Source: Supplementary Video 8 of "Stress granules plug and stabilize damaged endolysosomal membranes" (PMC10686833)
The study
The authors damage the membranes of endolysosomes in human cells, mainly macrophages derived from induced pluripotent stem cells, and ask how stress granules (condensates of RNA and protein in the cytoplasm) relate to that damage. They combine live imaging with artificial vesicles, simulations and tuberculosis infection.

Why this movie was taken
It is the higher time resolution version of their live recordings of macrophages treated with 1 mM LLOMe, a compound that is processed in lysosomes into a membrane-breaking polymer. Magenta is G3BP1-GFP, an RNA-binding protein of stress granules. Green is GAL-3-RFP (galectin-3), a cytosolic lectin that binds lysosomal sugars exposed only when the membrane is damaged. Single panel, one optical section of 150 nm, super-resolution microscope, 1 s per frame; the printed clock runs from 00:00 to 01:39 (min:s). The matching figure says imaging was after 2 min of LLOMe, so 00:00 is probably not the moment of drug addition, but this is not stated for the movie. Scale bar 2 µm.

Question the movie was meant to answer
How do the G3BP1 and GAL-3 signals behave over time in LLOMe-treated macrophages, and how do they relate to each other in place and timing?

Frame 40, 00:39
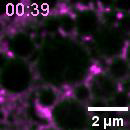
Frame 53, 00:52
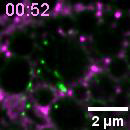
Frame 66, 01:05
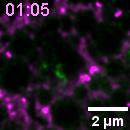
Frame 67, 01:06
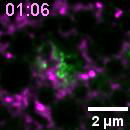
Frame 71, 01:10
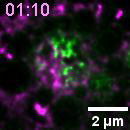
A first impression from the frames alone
The central vacuole narrows before it bursts, with a continuous G3BP1 strip along the retreating wall. Seen: the right wall moves inward by about 0.2 µm between 00:52 and 01:05, and a thin G3BP1 strip occupies the widened gap from about 00:58. The vacuole then fills with both proteins in one second at 01:06. Established: simple osmotic lysis predicts swelling and tension before bursting. Inference: narrowing instead suggests a slow leak or membrane loss first and a sudden second failure later, so rupture would have two stages. The retreating wall lies opposite the GAL-3 strip, so G3BP1 may simply fill space as the vacuole deflates, or condensates may pull or deform a slack membrane by wetting. A profile shifting through the thin section could look the same.

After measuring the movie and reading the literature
Two damaged vacuoles narrow before galectin-3 fills them
In this one recording, both vacuoles that could be measured before they filled with galectin-3 first became 8% and 15% narrower in the section, a few seconds after the first galectin-3 dots appeared, while six measured vacuoles that stayed dark did not narrow clearly in those seconds.

The tests that would settle this, volume in depth with a membrane label and a luminal dye, cannot be run on this recording, and the other movies opened are too slow. What follows rests on two vacuoles in one cell.

A vacuole about to be flooded by cytosolic protein might be expected to swell and burst. The central one instead becomes smaller in the section. Its right wall retreats by about 0.35 µm between frames 54 and 66, with little drift, and a G3BP1 strip 0.3-0.4 µm wide fills the space. The observation is real. The lower-right wall also retreats and the bottom does so late, while the left wall barely moves.

The order of events needs correcting. Galectin-3 dots appear at frame 49; the strip starts to rise at frames 52-56. Narrowing therefore follows the first sign of damage and precedes only the gross filling at frame 67.

Both measurable vacuoles that later fill with galectin-3 narrow first: central by 8%, lower-right by 15% in effective radius. None of six dark vacuoles narrows by more than 3% in the same seconds. Against this, two small vacuoles had narrowed by 10-16% earlier and did not fill in the frames viewed, the right vacuole lost 8% of its height, and the central radius had already varied between 25.1 and 26.7 px before damage. Narrowing is thus not exclusive to vacuoles that fill, and a single vacuole moving through the 150 nm section remains a serious rival.

The strip looks like ordinary cytosol. Its G3BP1 level is below wide cytosol and well below granules, and its G3BP1 to galectin-3 ratio is no higher than that of cytosol. It brightens as the gap opens. Pulling by a wetting condensate is not supported.

The best explanation, at about even odds, is partial deflation: early lesions let solute and water out, cytosol takes the vacated space, and bulk protein enters later. The shrinking profile, the order and the cytosol-like strip are seen; volume loss, the leak and a second failure are inferred.

The paper shows what appears to be this event in Fig. 1h but reports only intensities. The figure's 5 s steps do not match the movie clock by eye, so absolute times are uncertain. In papers I opened, LLOMe-treated lysosomes are swollen and healthy macropinosomes shrink over minutes. Staged damage before breakage is known for bacterial vacuoles (not opened). What is left as new is narrowing between first galectin-3 and filling, in two vacuoles: a lead, not a result.

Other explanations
1. Section artefact: each vacuole moves or rolls in depth so its profile shrinks, 32%. For: one 150 nm section; lower-right bottom edge drops within one time window; two small vacuoles narrowed at another time without filling; field content shifts 0.5-1.5 px. Against: six dark neighbours do not narrow in the same window and no whole-field jump. A single vacuole moving alone is not excluded.
2. Displacement or squeezing by neighbours, 12%. For: the upper-right vacuole's near wall was already advancing (L 14.6 to 16.4 px by frames 50-53, then 16.1), and the central left wall is static. Against: a pushing neighbour would not leave a widening cytosol gap.
3. A G3BP1 condensate wets and pulls the wall, 4%. For: the strip is continuous and joins a bright granule. Against: cytosol-like intensity and ratio; it brightens as the gap opens, not before. Timing within 1-2 s cannot separate cause from filling.
4. Bleaching, threshold or codec effect, 2%. Bleaching moves a fixed-threshold edge outward, opposite to what is seen; a half-maximum, magenta-only edge agrees.

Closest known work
Nearest opened: PMC10686833 (source): same vacuole, GAL-3 and G3BP1 intensities and plugging; what is left as new is the narrowing in 2 vacuoles between first GAL-3 dots and filling.
PMC12871838 (opened, passages): LLOMe-treated lysosomes by cryo-tomography; swelling, separable from rupture, and 50-400 nm holes. Same drug; opposite sign of size change, which speaks against generalising; no time course of one organelle.
PMC9203271 (opened, passages): healthy macrophage macropinosomes shrink to about 20% of volume over 5-15 min by ion efflux. Shrinkage of large vacuoles is normal physiology; slower, no damage.
PMC7416114 (not opened; title and opening): sphingomyelin exposure precedes catastrophic breakage of bacteria-containing vacuoles. Staged membrane failure is thus an existing idea; shrinkage unchecked.
PMC10481663 (not opened; abstract opening): TECPR1 recruited upstream of galectin at damaged lysosomes. Small damage first is an existing idea.
PMC4868309 (not opened; abstract opening): Shigella vacuole rupture with macropinosomes.

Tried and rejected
Threshold/watershed area leaked through unlabelled vacuole contacts and was rejected; for the record it gave central 6.25 to 5.54 µm2, lower-right 1.59 to 0.43 and inflated neighbours. First multi-vacuole edge script crashed after upper-left; redone with magenta only so GAL-3 entry could not move the edge. Condensate reading of the strip tested by intensity and ratio and not supported. Global focus or field jump tested: right-hand regions show no jump at frames 66-67, but upper-right frame-to-frame correlation dips to 0.8-0.9 in frames 51-58, overlapping the onset of narrowing, so some local motion then is real. Lower-left vacuole blurs and fills with magenta at frames 7-14 without GAL-3; inspected, not measured, could be leaving the section. First script failed on an import.

